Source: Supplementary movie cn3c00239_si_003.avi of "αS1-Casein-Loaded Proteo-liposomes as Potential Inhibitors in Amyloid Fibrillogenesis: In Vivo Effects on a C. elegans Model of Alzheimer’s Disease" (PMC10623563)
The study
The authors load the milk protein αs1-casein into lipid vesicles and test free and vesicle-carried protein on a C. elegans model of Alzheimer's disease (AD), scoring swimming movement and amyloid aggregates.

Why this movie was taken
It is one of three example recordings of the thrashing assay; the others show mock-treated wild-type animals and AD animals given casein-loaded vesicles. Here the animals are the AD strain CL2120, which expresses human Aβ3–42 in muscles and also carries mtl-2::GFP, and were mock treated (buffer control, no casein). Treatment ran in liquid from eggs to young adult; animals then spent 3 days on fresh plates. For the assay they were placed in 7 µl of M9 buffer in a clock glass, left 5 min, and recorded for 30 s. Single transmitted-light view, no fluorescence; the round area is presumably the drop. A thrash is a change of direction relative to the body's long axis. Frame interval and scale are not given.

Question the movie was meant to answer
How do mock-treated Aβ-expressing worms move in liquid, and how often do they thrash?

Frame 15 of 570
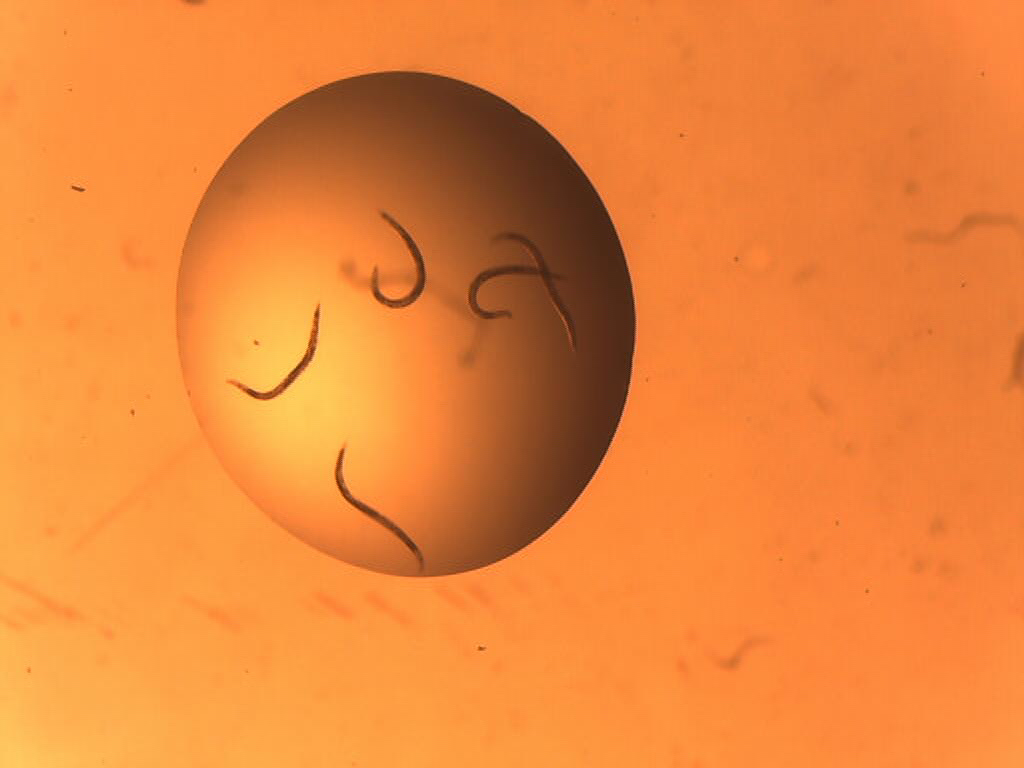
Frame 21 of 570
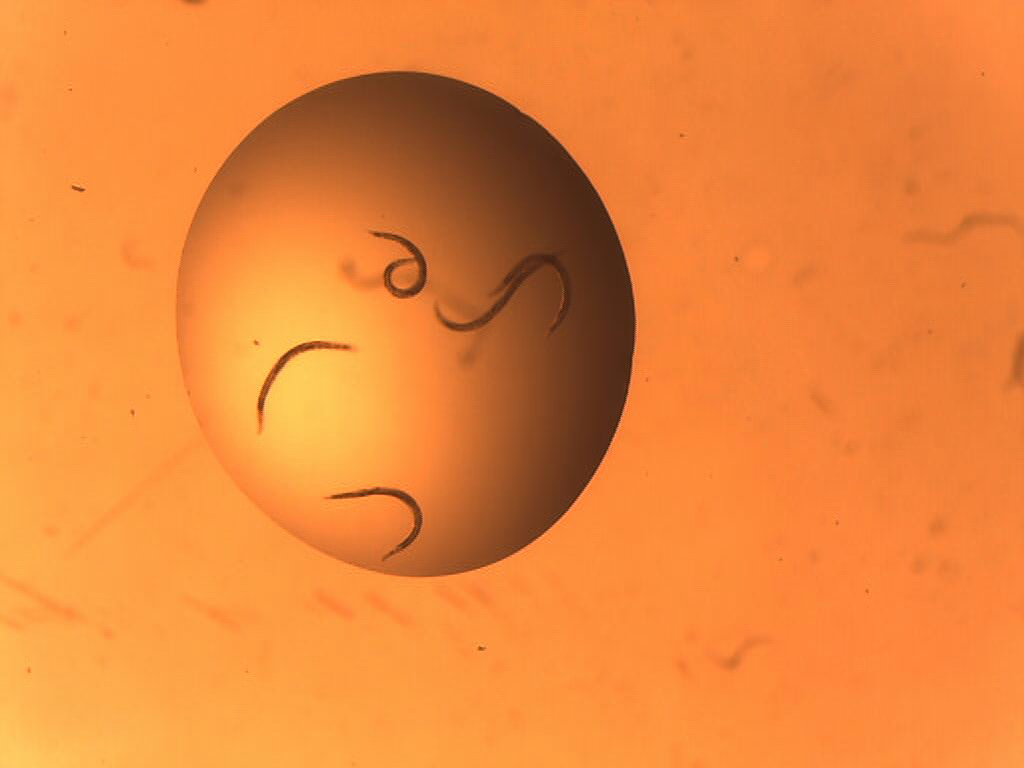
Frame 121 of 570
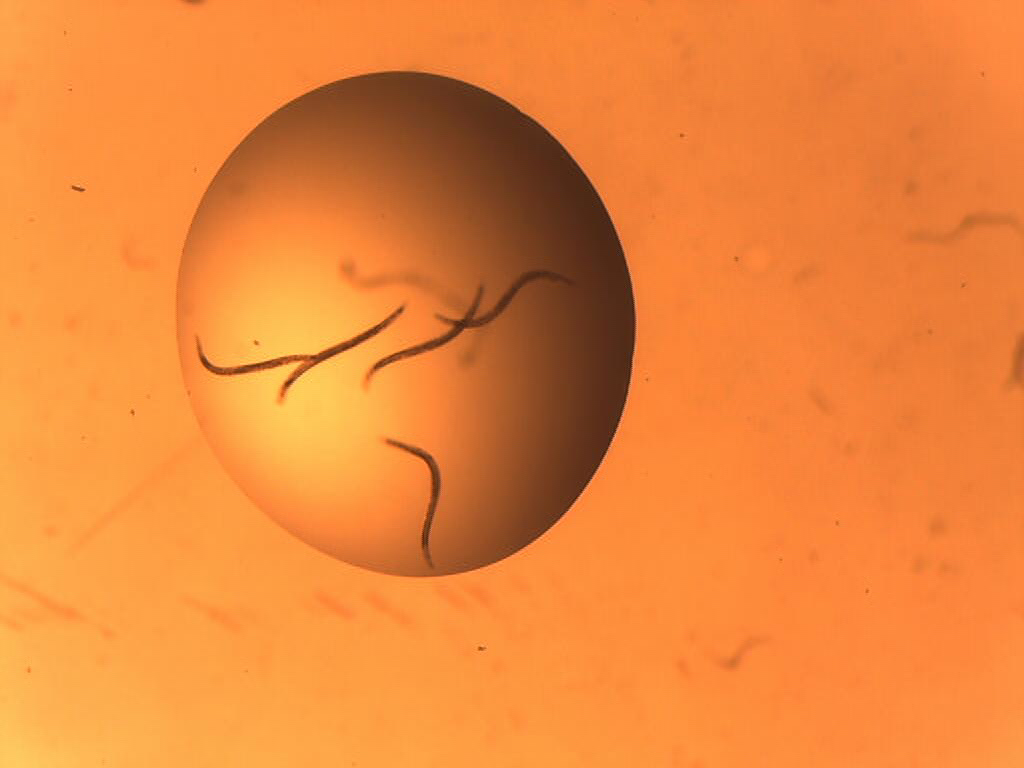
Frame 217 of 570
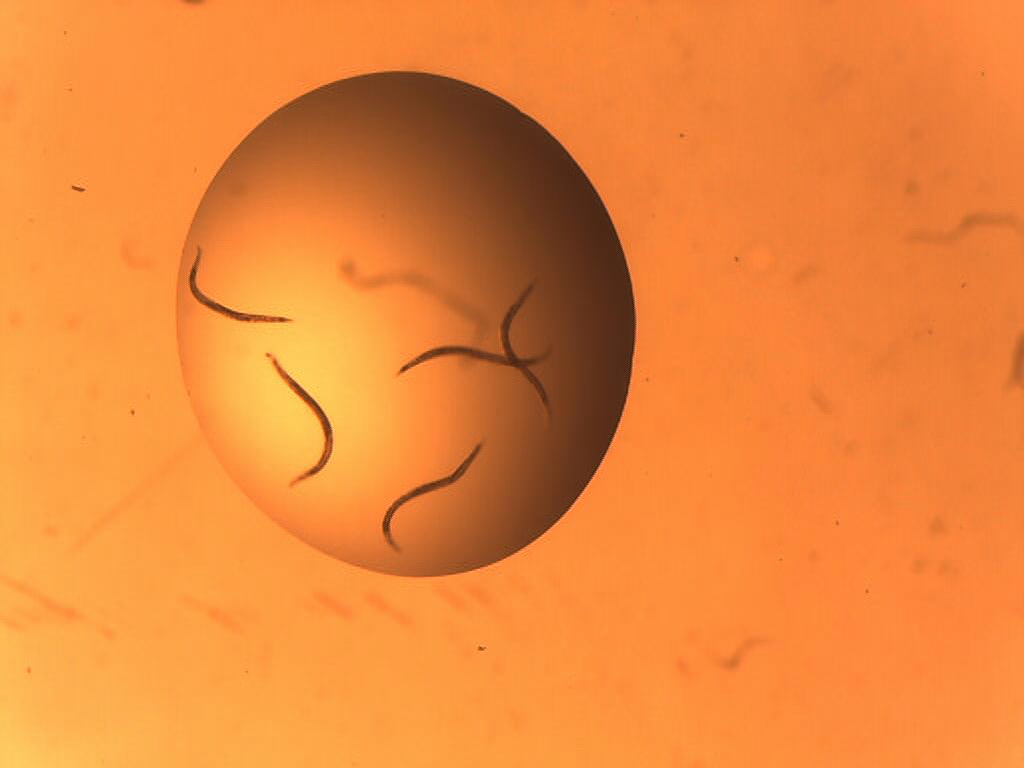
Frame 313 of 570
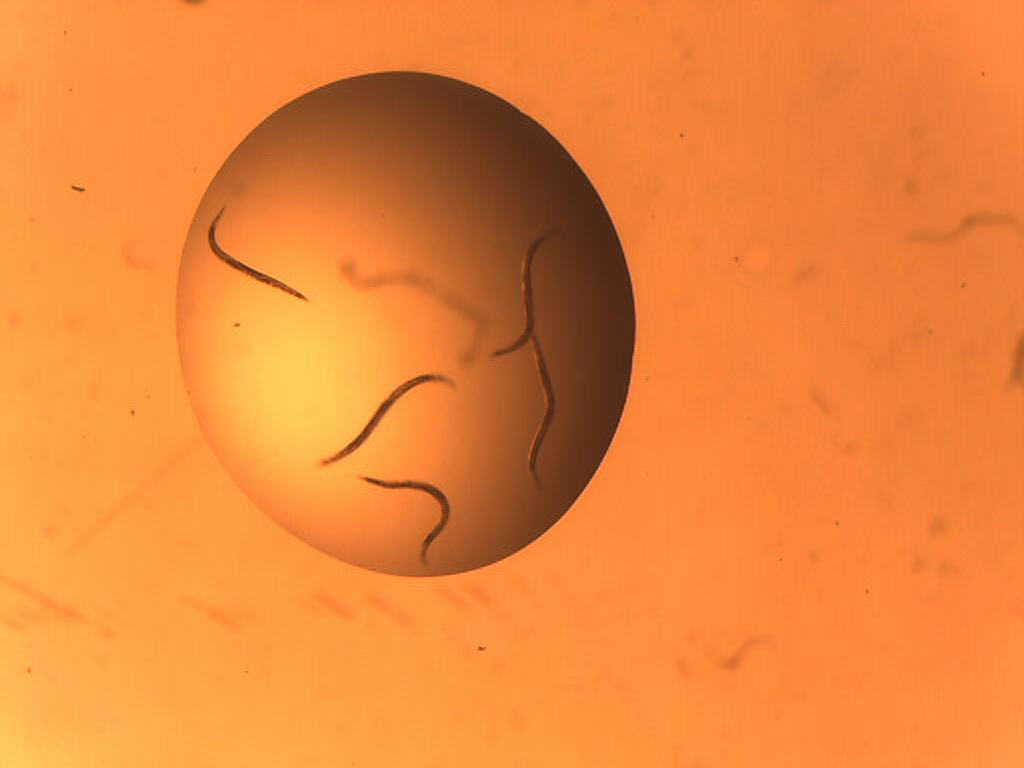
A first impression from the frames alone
All three closed coils seem to belong to one animal and curl to the same side. The notes describe a coil in the 'top worm' (about frames 15-32) and two in the 'central worm' (about 369-382 and 418-427) as if they were different animals. Position continuity through the contact sheets makes them the same individual. In frames 21, 374 and 422 the body curls clockwise when traced from the free end into the loop. The deep C that this worm shows again and again between frames 163 and 358 curls the opposite way. If the same end coils each time and the worm has not rolled, one set of body-wall muscle (dorsal or ventral) over-contracts repeatedly. From other work, deep omega-type turns are usually ventral, so this may be a normal biased turn. A side-biased Aβ burden or a delay in the opposing muscle is a more speculative alternative. The other worms make at most near-loops (the lowest worm at frames 244 and 293), so coiling looks like a trait of the individual rather than the group.

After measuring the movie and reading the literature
One worm coils thrice, always the same way
In the untreated Alzheimer-model movie, one of five swimming worms curls its head into a closed loop three times, each time toward the same side of its body, but healthy control worms in their one movie loop more often, so it looks like a normal turn and not a sign of disease.

What cannot be tested here comes first: the vulva is not resolved, there is no fluorescence, and each condition has one movie of five worms. So the ventral side, amyloid in this animal and any muscle cause are untested.

The first reader was right about what is seen. In the AD mock movie, 3 of 3 closed loops in isolated outlines, at about frames 20-28, 372-381 and 420-425, come from 1 of 5 worms. Viewed at every second frame, the coiler and the left worm keep their outer tips apart throughout their contact, so they do not trade places. When the worm is straightened and averaged, its internal pattern is the same before the overlap, after it and between the later coils (correlations 0.80-0.97); the left worm's is opposite. That also rules out a lasting roll. The pattern is not unique, since another track reaches 0.70.

The coiling end is the head: bending starts there and reaches the other end about four frames later. All three loops go to one side. The deep C on the other side is the other half of a normal alternating beat. A coil is one half-stroke held longer, reaching about 300 degrees, and opposite bends remain deep.

The other movies weaken any disease reading. The mock wild-type movie has 23 detected loop events against 3 here; 22 were viewed and all show closed or self-touching worms. One wild-type worm looped clockwise 3 of 3 times by eye, another bent beyond 230 degrees seven times one way and once the other, and one LipCas track looped 3 of 3 times one way.

Not all worms are one-sided. The lowest AD worm makes near-loops both ways, the LipCas looper later bends deeply both ways, and one wild-type automatic track changes sign, perhaps through end flips. The anatomical-side proxy agrees in 4 of 5 other tracks, with a further mismatch below threshold. So I claim same-side looping for this worm only, and repeated same-side loops as something that also occurs in some controls.

Known biology covers it. Curling is a standard swimming measure in wild type, coils in crawling worms are ventrally biased head-curvature pulses, and many swimmers do not flip sides. The source paper's thrashing text, Figures 4 and 5 and supplement do not mention coils. The finding is real, ordinary and of low interest; the amyloid reading is unsupported.

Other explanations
1. Side-biased amyloid load or muscle weakness in this worm (about 3%; untested directly). For: strain expresses Aβ in muscle, no stain on this animal. Against: the wild-type movie has more loops (23 against 3), and this worm's opposite-side bends stay deep (to about -200 degrees).
2. Identity swap at frames 98-147 (below 2%). Against: tips followed by eye every second frame; internal pattern before and after matches at 0.80-0.97 and is opposite in the left worm.
3. Different ends coil, or the body rolled (below 3%). Against: end tracking, wave direction and stable pattern. A roll that reversed between coils would not be seen.
4. Stable individual curler phenotype (about 20%, compatible with normal behaviour). For: 3 of 3 loops in 1 of 5 worms. Against: three events in about 30 s could cluster by chance or state; two are only about 50 frames apart.
5. Contact with a neighbour or drop edge triggers coils (about 7%). Loop 1 is near the right-hand pair, but loops 2 and 3 form with no worm touching.

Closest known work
Nearest: PMC4102393 (CeleST; passages opened). Same: self-touching O or 6-shaped curling during swimming, scored as percentage of time, present in wild type and increasing with age. Differs: the passages read do not give the side of repeated curls or treat Aβ strains.
PMC5030097 (eLife 2016; passages opened). Same: closed coils are a head-curvature pulse added to the body wave, and large coils are ventrally biased. Differs: crawling worms.
PMC12593005 (opened, first 12,000 characters). Same: non-conducting worms swim on one side without flipping. Differs: concerns left-right bends and dlg-1 variants.
PMC7884385 (search result only): bcat-1 knockdown and spasm-like curling; not opened.
PMC3531390 (search result only): male handedness; not opened.
Left as new: only the side record of three loops in one CL2120 swimmer. No paper on side-biased coiling in CL2120 appeared in checks or 38.

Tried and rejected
Automatic tracking through the overlap gave only fragments, so the bridge rests on frames viewed by eye plus the internal-pattern match. Automatic side scoring in the wild-type movie appears to flip ends during fast strokes (frames 13-14 against 25 in the left worm); wild-type loop sides were read from images, not blinded, and only for selected worms. In LipCas an apparent side change between the loops at 131-147 and 157-179 follows a gap and probable end flip; the images look like one long double coil. Holes made by crossing worms (LipCas 525-537; right-hand pair in the main movie) were not counted. Head assignment is weak in a few tracks (r 0.09 to 0.5) and those were not relied on. Patterns near zero (LipCas 0.01 with +332 degrees, -0.01 with -246 degrees) were unusable. An earlier count of 5 of 6 for the anatomical proxy included the reference worm itself; corrected to 4 of 5.

